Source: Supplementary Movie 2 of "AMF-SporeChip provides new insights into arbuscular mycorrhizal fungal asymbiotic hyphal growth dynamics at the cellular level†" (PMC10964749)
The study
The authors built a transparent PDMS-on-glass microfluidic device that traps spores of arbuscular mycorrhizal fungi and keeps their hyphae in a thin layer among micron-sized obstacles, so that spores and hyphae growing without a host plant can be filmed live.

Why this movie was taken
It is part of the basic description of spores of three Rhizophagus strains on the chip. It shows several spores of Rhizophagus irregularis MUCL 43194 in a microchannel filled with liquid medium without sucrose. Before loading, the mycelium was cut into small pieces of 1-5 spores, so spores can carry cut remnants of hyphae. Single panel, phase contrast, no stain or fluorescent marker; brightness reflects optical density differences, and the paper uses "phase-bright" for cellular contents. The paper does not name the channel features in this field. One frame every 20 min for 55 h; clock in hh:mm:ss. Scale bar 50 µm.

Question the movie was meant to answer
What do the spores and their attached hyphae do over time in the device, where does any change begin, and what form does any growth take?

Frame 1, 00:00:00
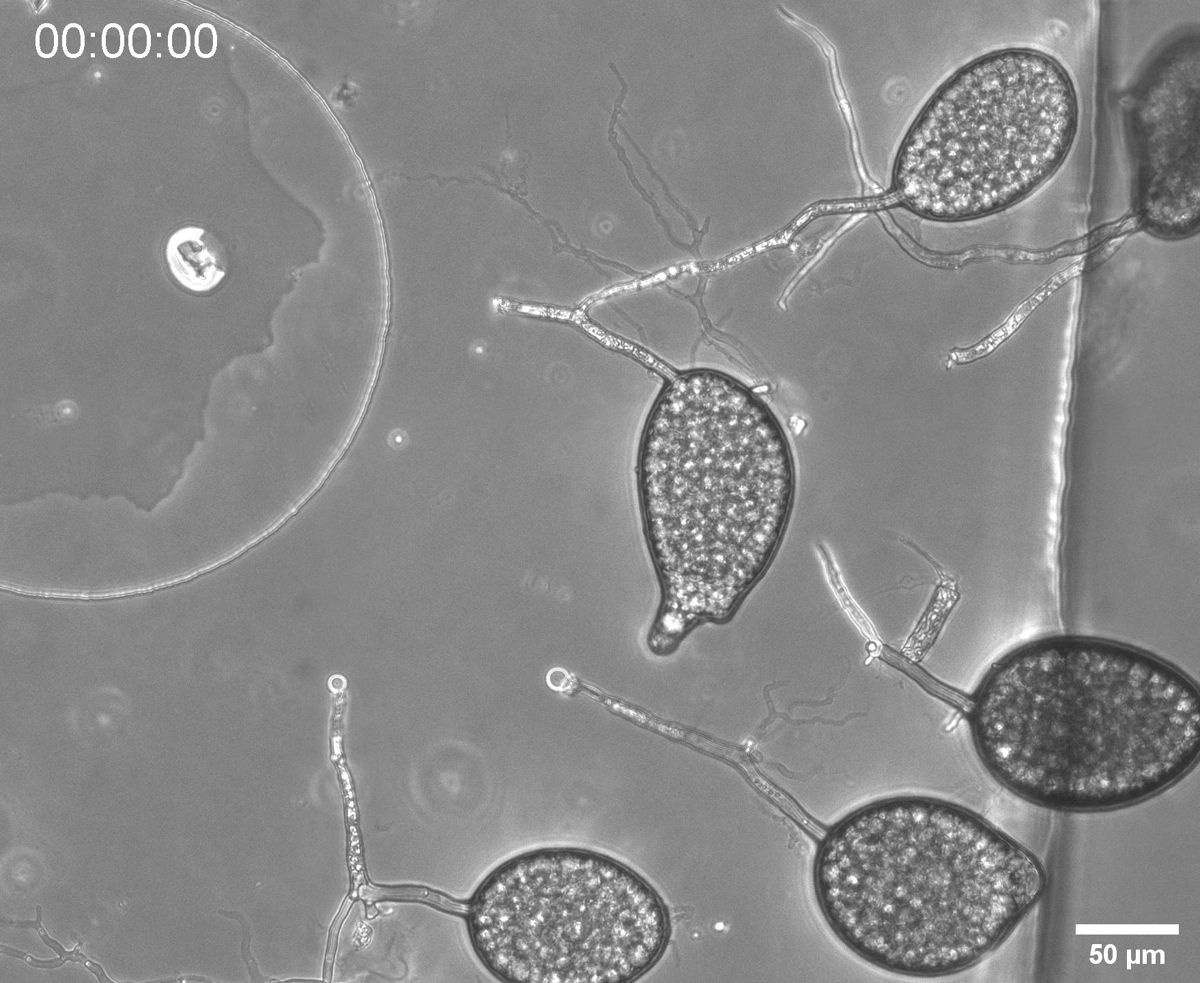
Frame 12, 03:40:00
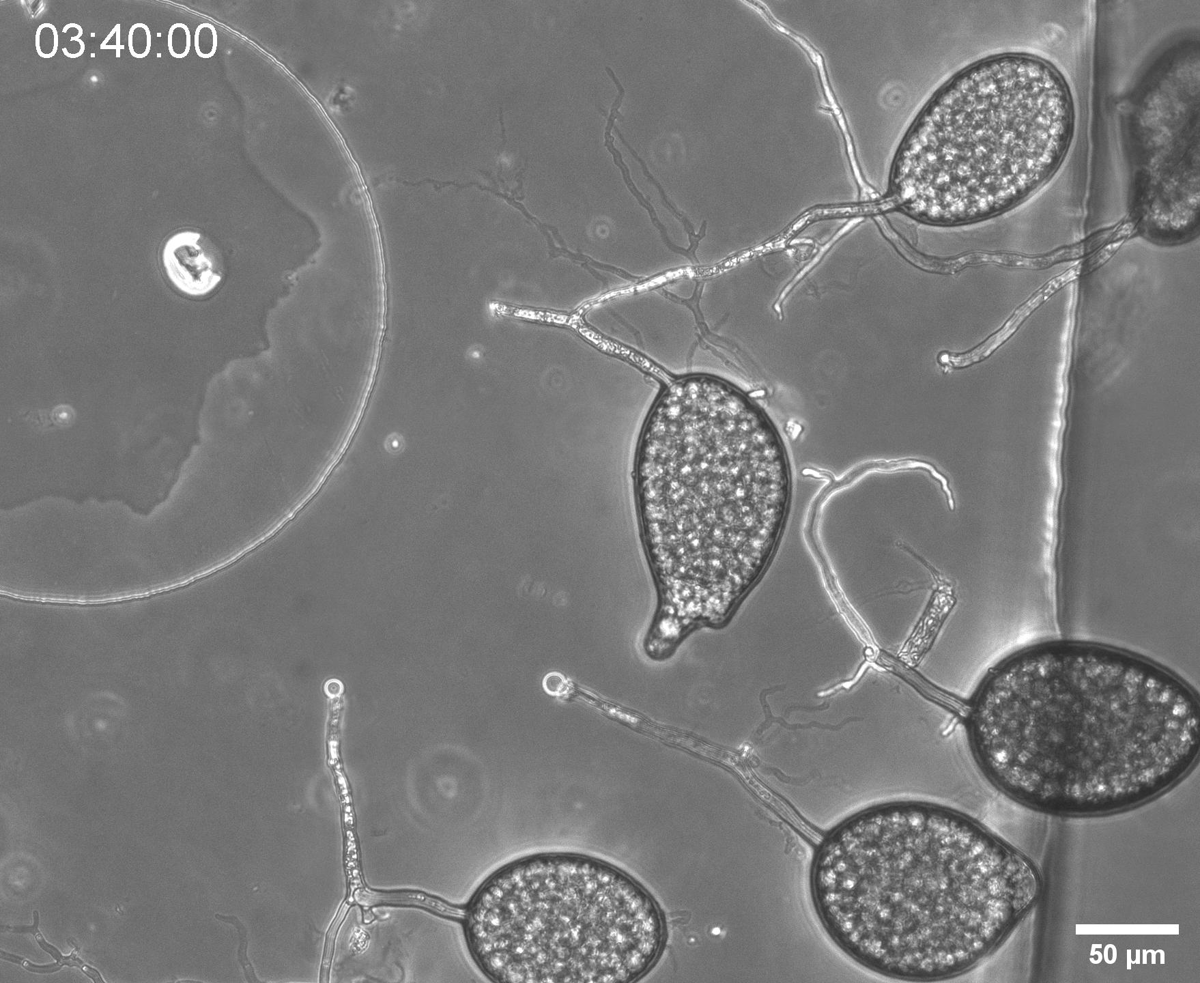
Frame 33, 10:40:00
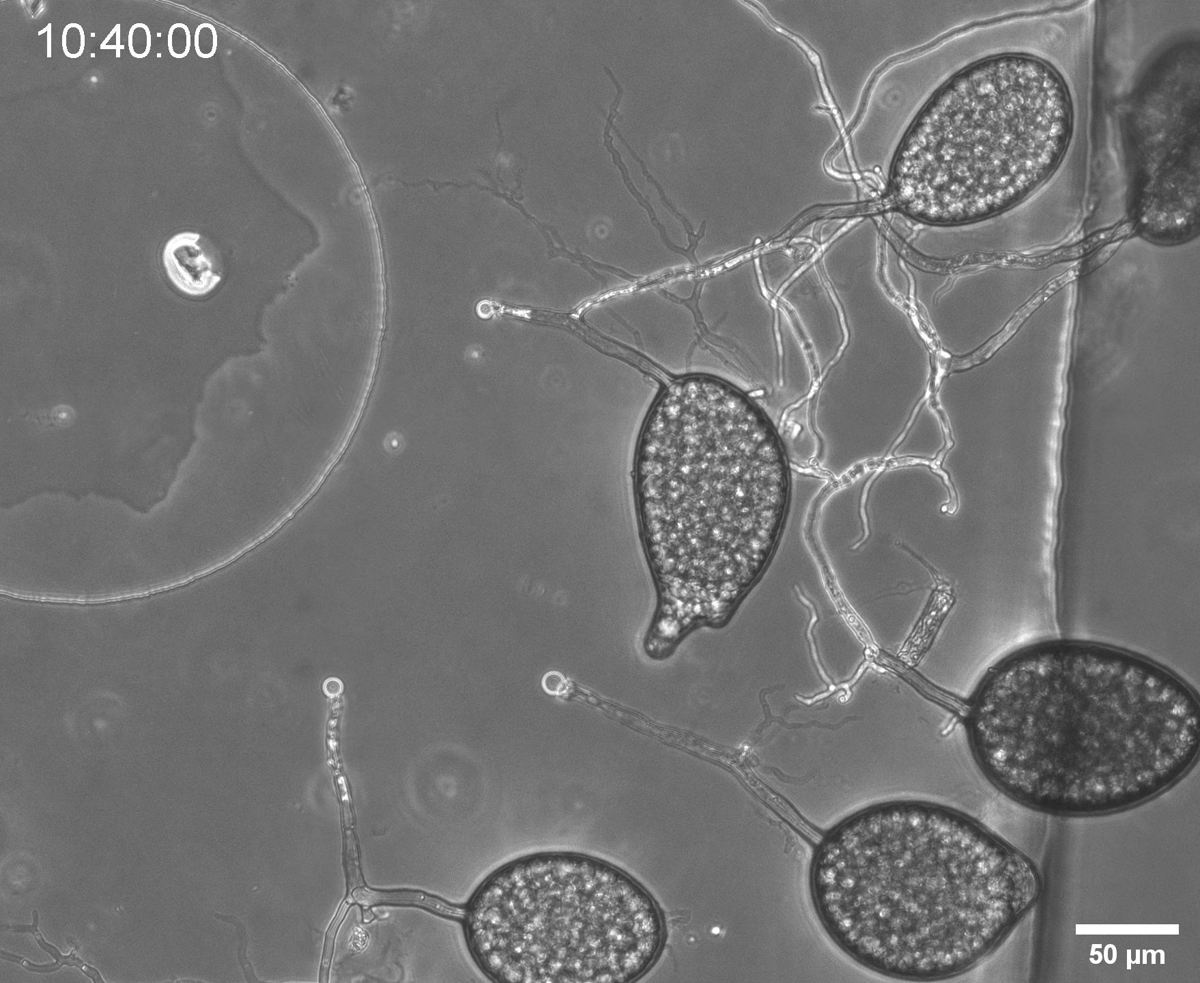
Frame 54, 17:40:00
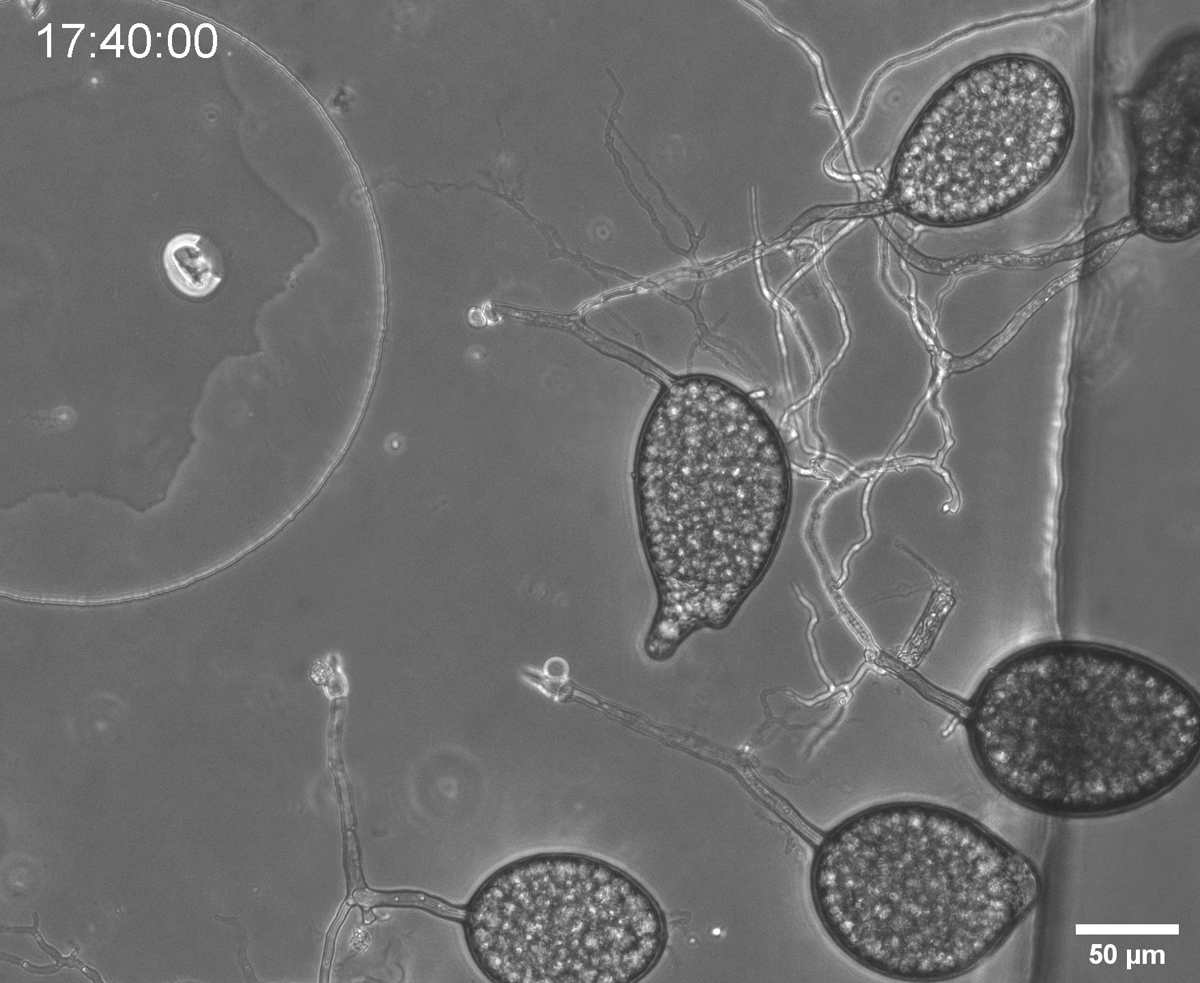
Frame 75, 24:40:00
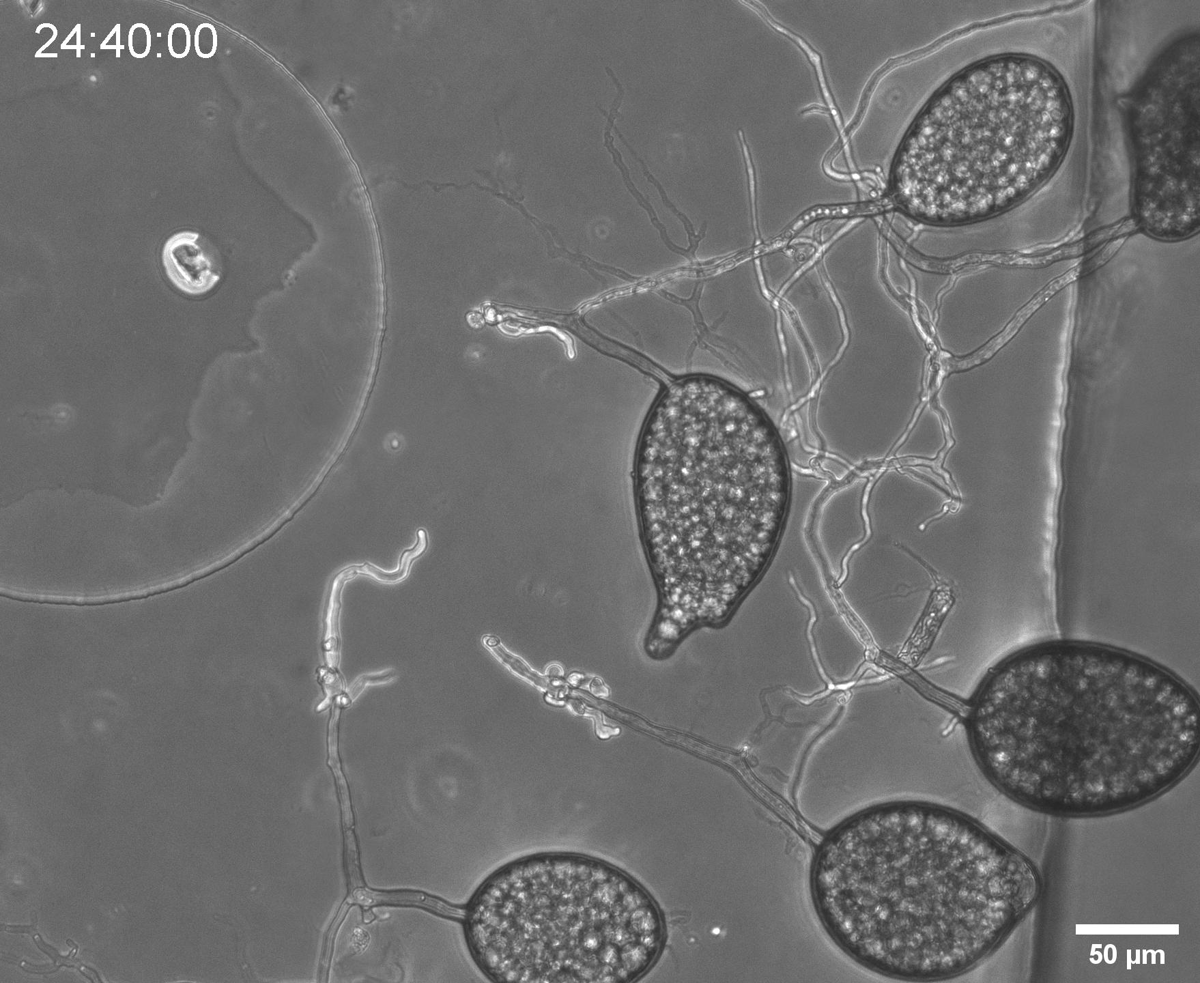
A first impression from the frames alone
The clearing front may be a new hypha growing inside the old one and pushing old contents out of the wound. Seen: bright contents do not fade evenly. A sharp spore-side edge travels to the cut end at about 0.15-0.2 µm/min and leaves a smooth grey lumen. In the lower-left hypha the edge arrives at about 13:20, the terminal droplet becomes a granular clump, and a tip emerges about 1 h later. Known: Rhizophagus/Glomus germ tubes often emerge through the lumen of the subtending hypha, and fungi can grow hyphae inside hyphae. Inference: the edge could be the apex of an internal germ tube acting as a piston, so discharge and regrowth would be one process. Its speed is close to that of the slower free tips. Vacuole expansion, pressure-driven leakage or an advancing cytoplasm front are alternatives. The shared stub's gap of many hours between clearing and sprouting argues against a simple version.

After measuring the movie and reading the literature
Clearing front in old fungal stalks before sprouting
In three of three old stalks measured in this movie, a sharp edge creeps from the spore side to the cut end before a new tip appears there, but in two of the three the bright contents ahead stay still and fade at the edge for most of its path, so the idea of an inner hypha pushing everything out is not supported and what the edge is remains untested.

What cannot be tested comes first. The movie has no stain for wall, membrane, lipid or nuclei, so the identity of the moving edge is open. One test of my own reading, whether particles behind the edge drift toward the cut end, was negative in the stalk where the test works (lower-right) and powerless in the other two.

The edge itself is real. In 3 of 3 old stalks measured, bright granular contents disappear along a sharp edge moving from the spore side to the cut end, at 0.170 (central), 0.165 (lower-left) and 0.077 µm/min (lower-right).

The first reader proposed that a new hypha inside the old one acts as a piston. For most of the path this is not supported. In 2 of 3 stalks the granules ahead do not move until the edge reaches them, and total brightness falls roughly with the remaining filled length. In 2 of 3, the droplet at the wound does not grow while the lumen clears. But some measurements favour pushing: lower-right contents compact in the first ten frames, the central plug slides at the front's speed near the end, and the central droplet grows. So pushing and discharge are real parts of the event, late or in some stalks, and the paper's 'directed discharge' is partly right.

The proposed link of clearing and regrowth holds in 2 of 3: lower-left and lower-right tips appear within about 2 h of the front's arrival, although the lower-left one then stalls about 3 h. The central stub waits 6-8 h.

In Movie 8 an ordered front is measurable over about 50 µm (frames 31-67, about 0.07 µm/min); further on the timing is not ordered, and arrival at the fused end near 57-59 h is by eye only. Movies 1 and 3 cannot test it; Movie 4 shows a different event.

My best reading, at about 40%, is that germinating cytoplasm takes over the old stalk and removes contents in place. The paper's refilling of emptied hyphae has a similar rate, but it turns the lumen bright, whereas here the lumen turns grey, so vacuole growth or lipid return to the spore stays a serious rival. No second wall is resolved in three of the segments checked; one ambiguous line in the central stub remains.

The event is in the source paper; the speeds, the still contents and the timing against emergence are not in the passages and figures opened. Claims are limited to three stalks in one field of one strain.

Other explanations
(1) New walled hypha inside the old one acting as a piston (the reader). FOR: front and emergence linked in 2 of 3; LR early compaction; central late plug slide at front speed; plug ejection; one extra contour in the central stub. AGAINST: contents static in 2 of 3 for most of the path, droplets unchanged in 2 of 3, no new inner wall line in LL distal, LL proximal or central-stalk profiles, the front halting at a constriction. Whole-path piston about 10%; internal walled hypha that consumes what it meets about 15%. A thin wall could be missed at 20x/0.45 NA.
(2) Directed discharge at the wound (the paper). FOR: central droplet growth, late slide, granules entering the LL droplet. AGAINST: LL and LR droplets do not grow while most lumen clears. About 15% as the whole account.
(3) Vacuole expansion or lipid mobilised back to the spore along a front. FOR: phase-grey lumen behind the edge, removal without discharge. AGAINST: does not itself explain ejection and tip. About 20%.
(4) Focus, drift or illumination artefact: excluded for the 3 stalks (registered, normalised, different times and speeds).

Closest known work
PMC10964749 (source; opened) is nearest: same event in the same movie, called a directed discharge before germination. What is left as new: front speeds in 3 stalks, contents ahead static in 2 of 3, droplets not growing in 2 of 3, and tip emergence within about 2 h of front arrival in 2 of 3.
PMC7989550 (opened, passages): cut R. irregularis hyphae form a plug and new tips emerge through the septum; no creeping front in the passages read. Cites de la Providencia 2005 and 2007, not opened.
PMC11570285 (opened, passages): germination of isolated R. irregularis hyphae, long and short germ tubes; no lumen dynamics found.
Six searches found no report of a clearing front or internal regrowth in AM fungal stalks; older morphology papers are outside their reach.
Established knowledge: Glomus/Rhizophagus germ tubes commonly emerge through the subtending hypha.

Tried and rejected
Single-threshold front tracking failed (locked on static features), replaced by last time above baseline. Particle drift behind the front, which I had read by eye as tipward: not significant in any stalk; claim dropped. Movie 8 front over the full 170 µm: change points not ordered (rho -0.01); claim narrowed to 50 µm. Upper arm as a clean opposite front: not supported. Jitter ahead versus behind in the main movie: LL 2.4/1.7, central 4.3/4.8, LR 4.2/3.5, no consistent contrast. Second inner wall in profiles: inconclusive, control branch not comparable. Rounded dome at the LL junction as an internal apex: present at frame 1 and does not move.

